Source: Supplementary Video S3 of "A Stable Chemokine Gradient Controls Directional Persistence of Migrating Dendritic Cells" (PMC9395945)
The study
The authors place mouse dendritic cells in a flow-based microfluidic chamber, expose them to precisely controlled soluble chemokine gradients that are either stable or changing, and use live confocal imaging to ask how the cells sense direction.

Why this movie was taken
It tests a perturbed gradient. The cells are LPS-matured, bone marrow-derived dendritic cells from Lifeact-EGFP mice (green, labels F-actin) on a fibronectin-coated 2D surface. Red is 10 kDa dextran Alexa Fluor 647, a stand-in that shows where the chemokine CCL19 is; the gradient runs horizontally, across the flow. A stable CCL19 gradient is applied, then removed by changing the flow 30 min after the start of the video. Coloured dots and lines are manually tracked cells and their paths; some colours are used for more than one cell. Single panel, 10x objective, images acquired every 2 s, 52 min in total; the clock is printed at lower left. No scale bar is visible.

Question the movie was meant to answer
How do the cells move while the chemokine gradient is present and after it is taken away?

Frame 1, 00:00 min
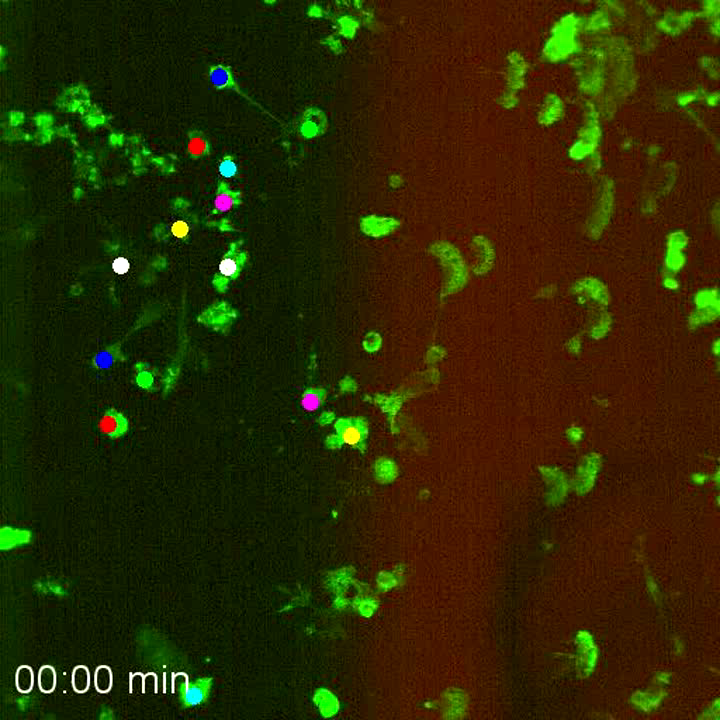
Mature dendritic cells rest on fibronectin beside a stream of CCL19, and this experiment asks how they steer while the gradient holds and after it is withdrawn at 30 min. LPS maturation is known to raise CCR7, the receptor for CCL19. In other work on dendritic cells, CCR7 steers mainly through Gi and MAPK signalling and reshapes actin through RhoA or, in LPS-matured mouse cells, Rac and Cdc42, while PI3K mostly supports survival [PMC7174648]. Probably one side then grows actin toward the chemokine while myosin retracts the rear and integrins grip the fibronectin. Lifeact reports F-actin; dextran, of roughly CCL19's size, stands in for the chemokine but need not match it exactly, as the two form differently shaped gradients in collagen [PMC9234131].

The gradient is already in place: dextran is low on one side, high on the other, and rises over a fairly narrow zone between. The tracked cells start in the dextran-poor region or near its edge, so most probably sense little chemokine until they approach the transition. Many there are compact or clumped, though a few extend long, thin processes. Within the dextran-rich region, several cells are crescent-shaped with broad actin-containing fronts, and one has fine fibres on its concave side, probably retraction fibres left behind as it advanced. That suggests polarised, motile cells, but local density and adhesion could also shape them. No paths are drawn yet, so direction remains untested.

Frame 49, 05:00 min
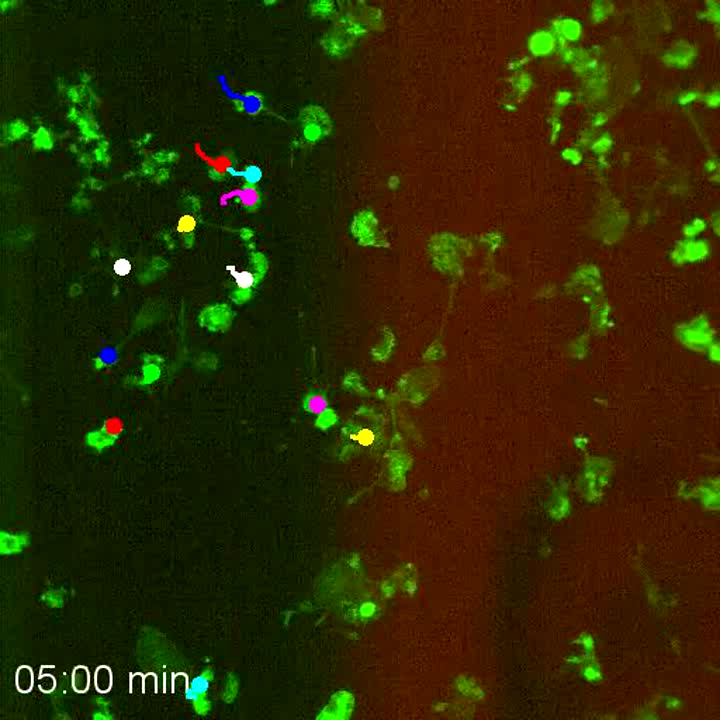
Several tracked dendritic cells have begun moving up the gradient, well before reaching visible dextran. The clearest are in the upper group facing the transition: their paths share a component toward the CCL19 side but differ along the flow axis, which argues against passive drift. Cells farther back barely move. My earlier guess that cells out here sense little chemokine now looks too strong: CCR7 probably detects CCL19 below the level where dextran shows, although distance alone does not explain who moves, since one marked cell near the transition also advances little.

The topmost tracked cell travels along its thin process, which shortens as the body advances. Contractile pulling on an anchored process or its neighbour could therefore contribute.

At the transition, a round cell opens into a crescent, probably an actin-rich front. Within the dextran-rich region, some crescents instead collapse or become irregular, consistent with continual protrusion remodelling rather than uniform advance.

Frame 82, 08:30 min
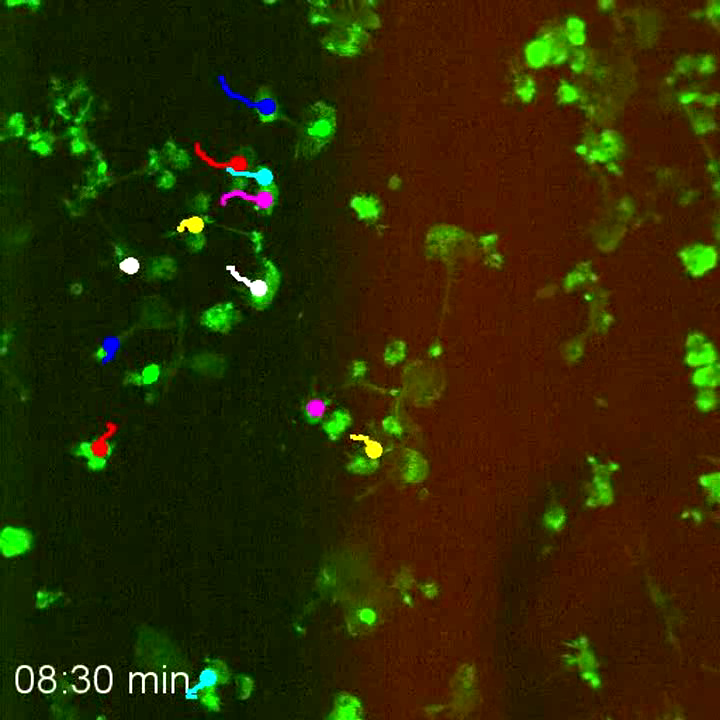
The upper group of dendritic cells now steers more directly up the CCL19 gradient. Several paths that first ran obliquely have turned and lie nearly straight along the gradient, as if CCR7 signalling keeps reorienting an already motile cell. The topmost cell and its neighbour advance more slowly than in the first five minutes, so better alignment has not brought greater speed. One cell leads with a broad, Lifeact-rich crescent whose convex side faces the chemokine, consistent with Arp2/3-driven growth at the front.

Two cells farther back also begin creeping up-gradient, but another there moves mostly along the flow axis. The most distant one heads obliquely away, and its marker covers the longest distance of any in this interval, mainly between 06:00 and 07:10. Part of that is the marker passing from one side of the body to its middle, but the body shifts too. Weaker signal could leave such cells motile without direction; cell-to-cell differences in CCR7 or adhesion are also possible. Near the transition, a touching pair separates: one advances while its partner stays, in nearly the same chemokine.

Process-pulling may still help the topmost cell, but similar advance by cells without an obvious tether makes it an unlikely general mechanism.

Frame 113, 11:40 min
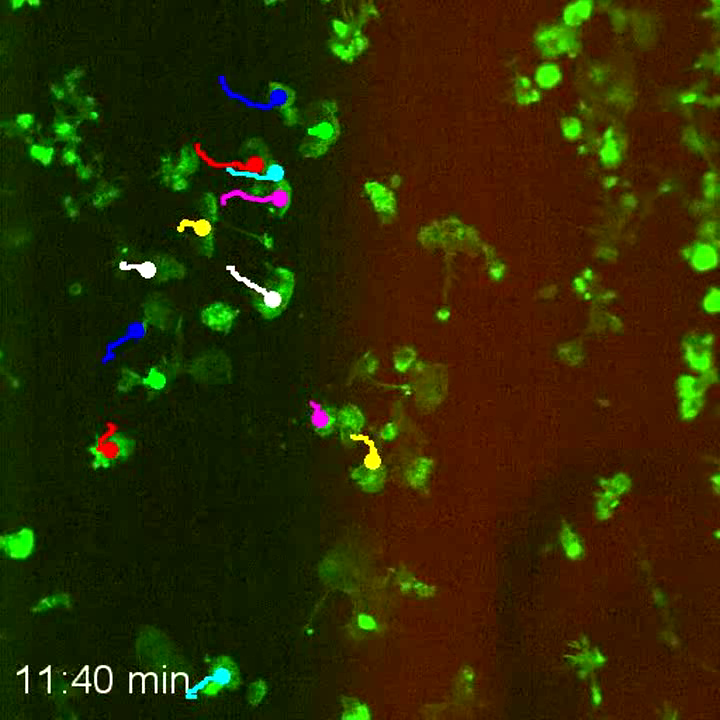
Dendritic cells farther from the CCL19 stream are now joining the up-gradient movement, and two do so by bringing up their rear. Each has a broad, thin region nearer the chemokine that barely shifts while the marked part closes on it, slowly at first and mostly after 10 min for the lower one. This suggests the front spread and gripped first, then myosin contraction pulled in the rear, so marker speed here partly reflects cell shortening. The cell that had headed away also turns up-gradient, weakening my suggestion that weak signal holds distant cells back; a delayed start may explain it better.

The upper group keeps advancing steadily, but the topmost cell now veers along the flow axis, away from its former tether line. Two cells at the transition likewise move mainly along the flow axis; crowding or a shallower local signal difference could explain this.

Within the dextran-rich region, one cell broadens its crescent as its long tail shortens, pointing along the flow axis: polarity without up-gradient steering.

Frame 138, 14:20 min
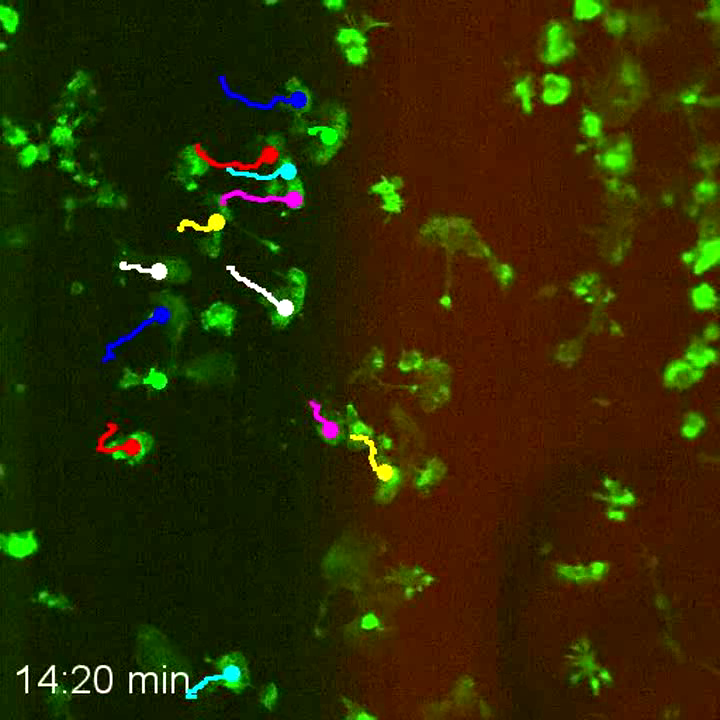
Chemotaxis continues in the unchanged gradient, and steering is being corrected cell by cell. The most distant tracked cell, which began along the flow axis, has completed a sharp turn and now heads steadily up-gradient. Its ragged outline gives way to a smoother Lifeact-rich rim on the chemokine-facing side, so the actin front has probably been rebuilt there rather than merely bent. The topmost cell also resumes up-gradient movement, making its veer transient.

Of the two cells bringing up their rears, the lower is among the fastest now, and its thin front has spread into a curve and advanced; what I read largely as shortening has become real translocation. The upper still gains more at its rear than its front.

The two transition cells keep drifting along the flow axis but now also gain ground up-gradient. One compact, unmarked cell amid the migrants stays put, so local CCL19 alone does not decide who moves; CCR7 level or adhesion could.

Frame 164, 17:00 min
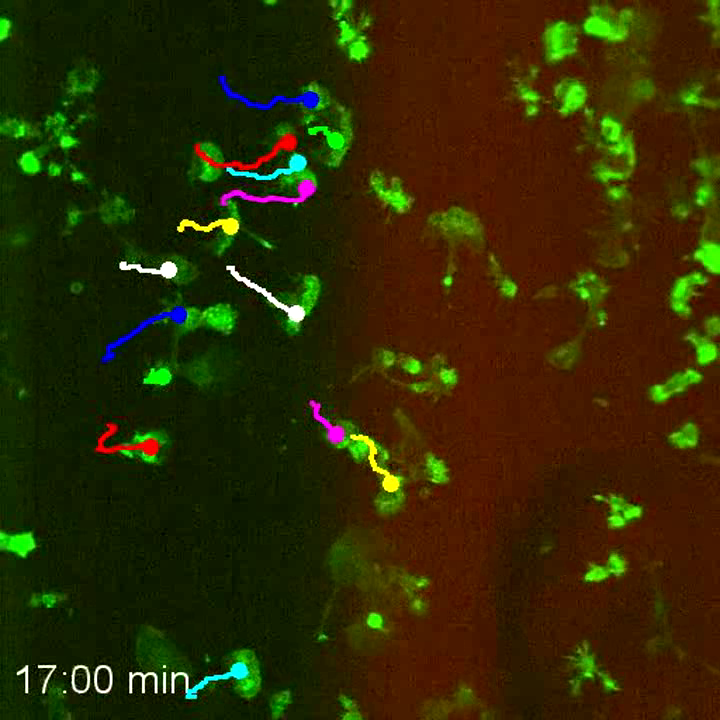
Chemotaxis continues up the unchanged CCL19 gradient, but cells nearing the transition no longer steer as precisely. Three neighbours in the upper group, whose paths had run almost straight up-gradient, now bend together along the flow axis while still gaining ground. Other cells bend the opposite way, so flow drag is unlikely; contact within this crowded group or a change in the local signal slope could explain it. By contrast, the distant cell that made the sharp turn holds a straight up-gradient course and advances as far as the fastest upper cell, so a late start has not left it less responsive.

The lower of the two cells bringing up their rears draws in its curved front and pushes a narrower one against the compact stationary cell, leaving a thin process that probably still grips the fibronectin. Just below, another cell keeps its rear lobe until about 16:00, then loses it within 30 s with little forward gain: probably adhesion release followed by myosin-driven retraction.

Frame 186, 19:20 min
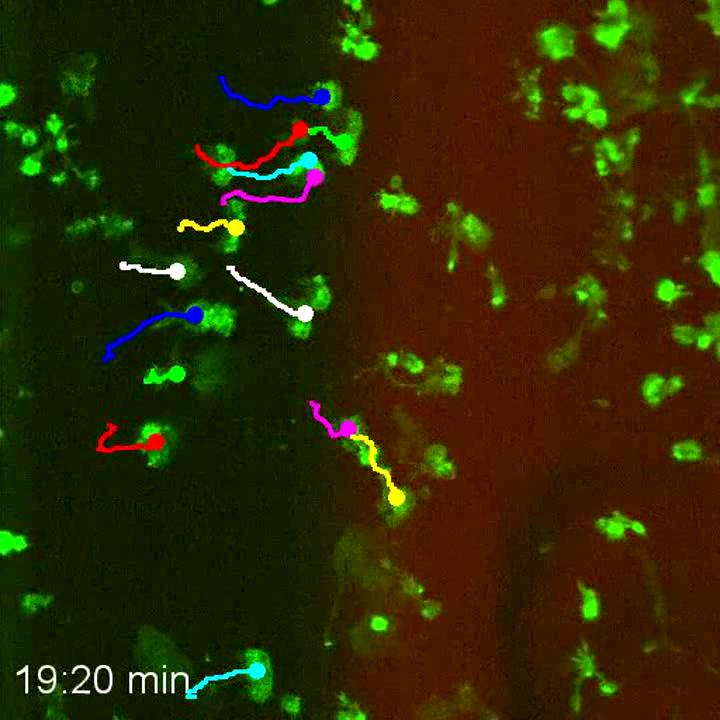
The dendritic cells keep climbing the unchanged CCL19 gradient, but the bend in the upper group is not shared: one of the three neighbours again runs almost straight up-gradient while the other two keep veering. That favours local contacts or each cell's own front dynamics over a common change in signal. The upper cell that had moved obliquely and one of the transition cells also turn up-gradient; the other transition cell keeps drifting along the flow axis.

Another upper cell withdraws its chemokine-facing process while its body barely advances, so this process was not pulling it forward. The lower rear-gathering cell presses onto the compact stationary cell as its thin process fades, suggesting adhesion release. The compact cell was separated from it by a clear gap until about 16:00 and its far edge does not move, so the marked cell is probably sliding against or over a neighbour rather than filling a front of its own.

In the dextran-rich region, the cell with a broad dome-shaped front and a tail draws in one side of the dome over about a minute and a half, leaving fine fibres where that side had spread. This looks like gradual retraction with lagging adhesions, which reshapes the cell without moving it up-gradient.

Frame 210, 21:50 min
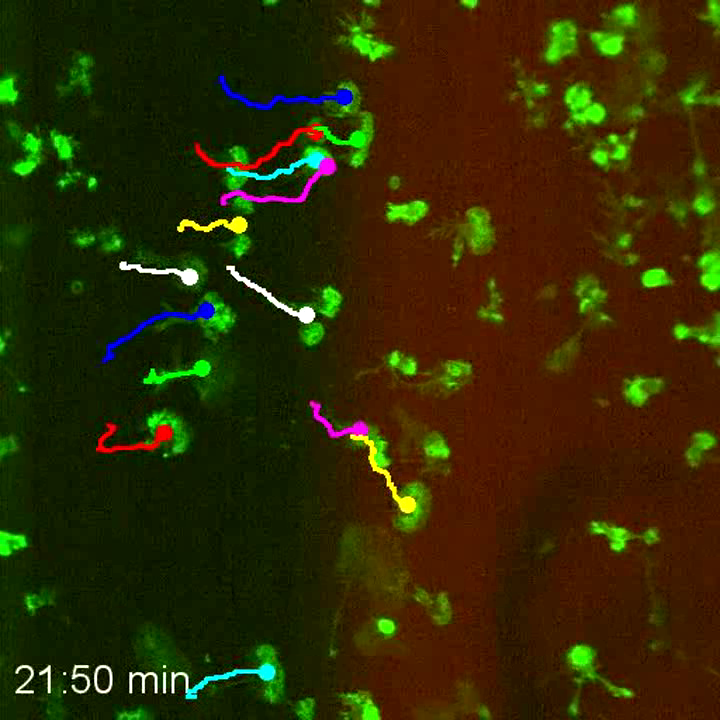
Chemotaxis continues, but cells that spread across the gradient now stall. Two tracked cells carry actin-rich lobes on either side of the marked region along the flow axis, and their markers barely advance; in the one nearer the transition, both lobes still creep up-gradient. Rival fronts may be sharing traction, though touching neighbours could look the same. The dextran transition itself has begun to shift slightly toward the cells, which should raise their signal rather than lower it.

Both transition cells now gain ground up-gradient, and the one that kept drifting along the flow axis has spread a Lifeact-rich crescent toward the chemokine, so its steering probably recovered as that front formed.

Farther back, the cell that was slow to start becomes the fastest tracked one as it moves into a faint, thin spread region that hardly shifts. The lower rear-gathering cell keeps pushing onto the compact cell, whose far edge stays put, so the two outlines now overlap as one mass.

In the dextran-rich region, a compact cell travels along the flow axis onto a branched one at about twice the speed of the fastest tracked cell; weak adhesion and flow could explain that.

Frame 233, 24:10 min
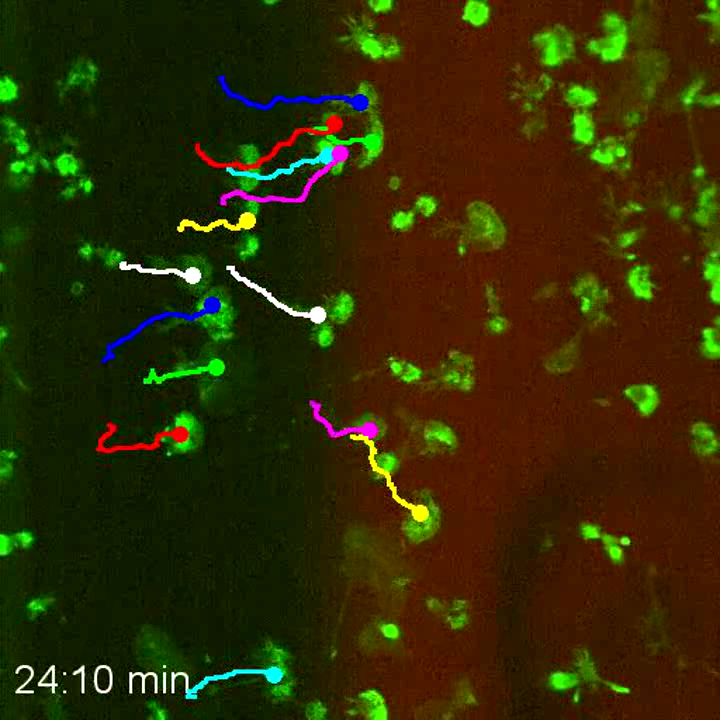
Chemotaxis continues, and the stall in cells spread across the gradient proves at least partly transient. The one nearer the transition now advances with both its lobes, and its earlier oblique path straightens up-gradient; a second two-lobed cell farther back also gains ground. Rival fronts therefore do not necessarily halt a cell, although the lobes could still belong to neighbours.

The most distant cell, which turned sharply early on, is now among the fastest. It loses its broad rear portion and becomes a compact crescent with a smooth, Lifeact-rich front; its body gains more than its leading edge, consistent with actin-driven protrusion plus myosin-driven rear retraction. In contrast, the lower rear-gathering cell slows while it overlaps the compact cell, and a second lobe extends from their shared mass along the flow axis, perhaps the neighbour being squeezed aside.

The upper leaders pass the middle of the dextran transition without stopping. They do so mainly by their own migration, helped a little because the transition has crept toward the cells by roughly a third of a cell width since 19:20. Deeper in, an elongated body becomes two compact ones, more likely touching cells separating than division.

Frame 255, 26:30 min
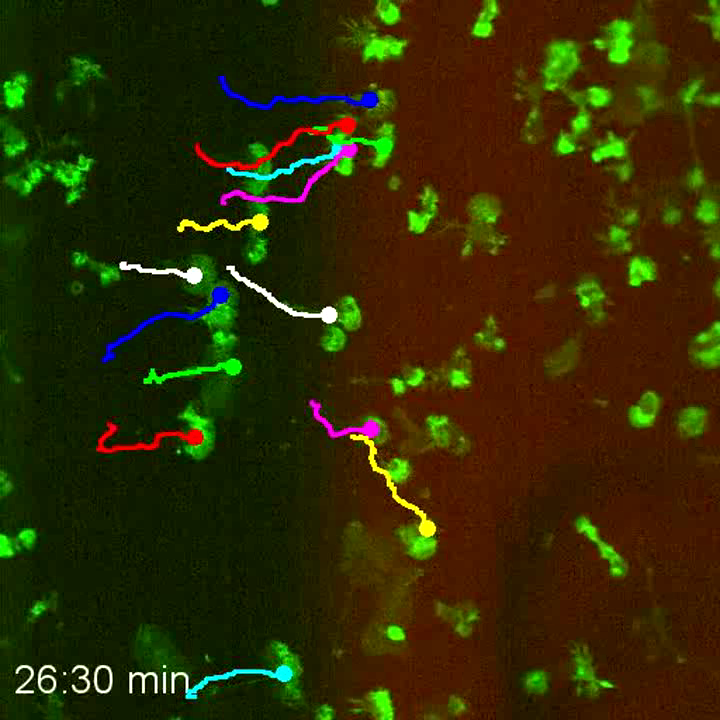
Most tracked dendritic cells still climb the CCL19 gradient, although its dextran transition has crept about half a cell width toward them since 19:20. Steering remains unreliable where dextran is already visible. One transition cell stalls; the other moves mostly along the flow axis again, its body lying away from the up-gradient side of its marker, so its recovery at 21:50 was brief. Shallower CCR7 signalling differences or partial receptor saturation could explain this, although the upper leaders continue into dextran at a similar pace to cells behind them.

Farther back, the slow starter is again fastest and reaches the chemokine-facing edge of the nearly stationary thin region, as expected if it is drawing its body over its own spread front. The most distant cell advances front and body together, indicating true translocation. Two neighbours diverge: one nearly halts, while the other veers toward it after about 25:20, perhaps through contact.

In the dextran-rich region, the two recently separated bodies rejoin, further weakening division as the explanation, and a dome-shaped front retracts into a ragged outline.

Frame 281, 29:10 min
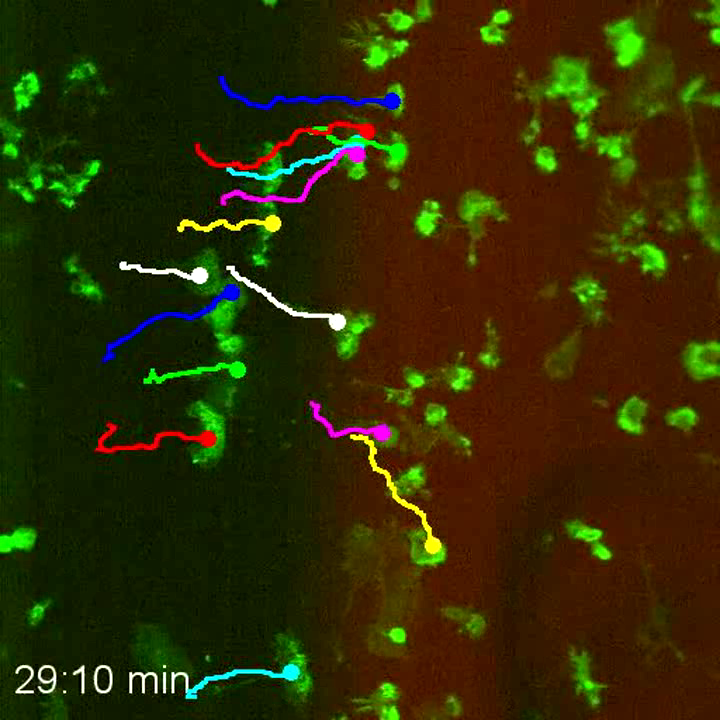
Chemotaxis continues up a CCL19 gradient that has hardly moved since the last view, so this is the baseline just before withdrawal. The fastest tracked cells are now upper leaders already at or inside visible dextran. That argues against general receptor saturation there, so I would now give less weight to the saturation I proposed for the transition cells. The stalled one moves up-gradient again, while the other still travels mainly along the flow axis.

The slow starter falls from fastest to among the slowest just after reaching the edge of its thin region, supporting the idea that it was mostly pulling its body over a front already spread. The most distant cell instead advances its broad Lifeact-rich crescent and body together.

Deep in dextran, one compact cell moves back toward the transition and then fades from view by about 29:00, possibly by lifting off, so it is poor evidence about steering. Dextran there is not strictly flat either: it peaks just beyond the transition and falls slightly toward the far edge. A neighbouring branched cell withdraws several thin processes, while its opposite end reshapes and spreads: probably protrusion and retraction reorganising polarity without clear translocation.

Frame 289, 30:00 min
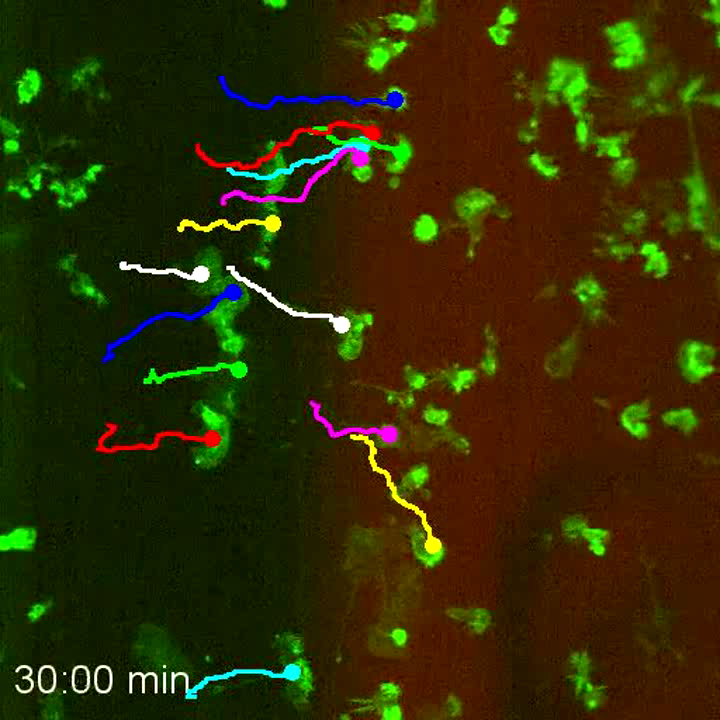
The chemokine has not yet visibly gone: at 30:00 dextran still shows the same low-to-high transition, so the dendritic cells are still responding to the gradient and any changes here should not be credited to withdrawal. Several cells at or inside visible dextran advance, and the transition cell that had stalled earlier is now the fastest tracked cell, so its pause was not lasting desensitisation. Many cells farther back barely move, but the most distant sharp-turner keeps its recent pace. Distance from dextran therefore does not set speed by itself, and 50 s is too short to separate a weaker signal from ordinary pauses. The other transition cell, which had kept travelling along the flow axis, stops with a rounded, Lifeact-rich body.

In the dextran-rich region, actin shape changes without matching translocation: a compact cell rounds up from an irregular outline, probably by withdrawing protrusions under cortical contraction, while another flattens from round into a short crescent and a third's smooth crescent becomes notched. Such asynchronous remodelling in similar dextran points to each cell's own protrusion cycle.

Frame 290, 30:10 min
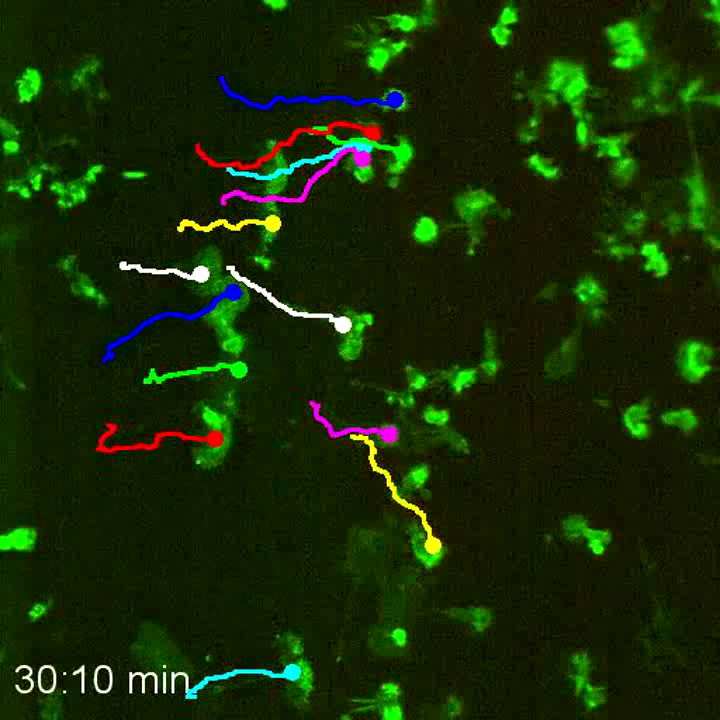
The flow change is now withdrawing the gradient: between 30:00 and 30:10 dextran in the former rich zone loses nearly nine tenths of its excess. Only a faint step remains where the transition was, so the gradient is greatly weakened but not quite gone at this moment. CCL19, being of similar size, should wash out of the fluid about as quickly. However, cells responded earlier where dextran was barely visible, so a weak residual gradient, or some chemokine held on the fibronectin or cells, cannot be excluded.

The dendritic cells have not yet visibly responded. Their crescents, round bodies and thin processes persist, and the few small up-gradient marker steps are no clear departure from earlier movement. A single elongated Lifeact body appears among the chemokine-poor cells, probably a loose cell carried by the disturbed flow, but the intact thin processes argue that the change did not tear the tracked cells loose. CCR7-bound ligand, existing Rac activity and actin polarity probably outlast the external signal for a short time. The cells therefore enter withdrawal still polarised; what follows will test whether they can hold direction without the gradient or only keep moving.

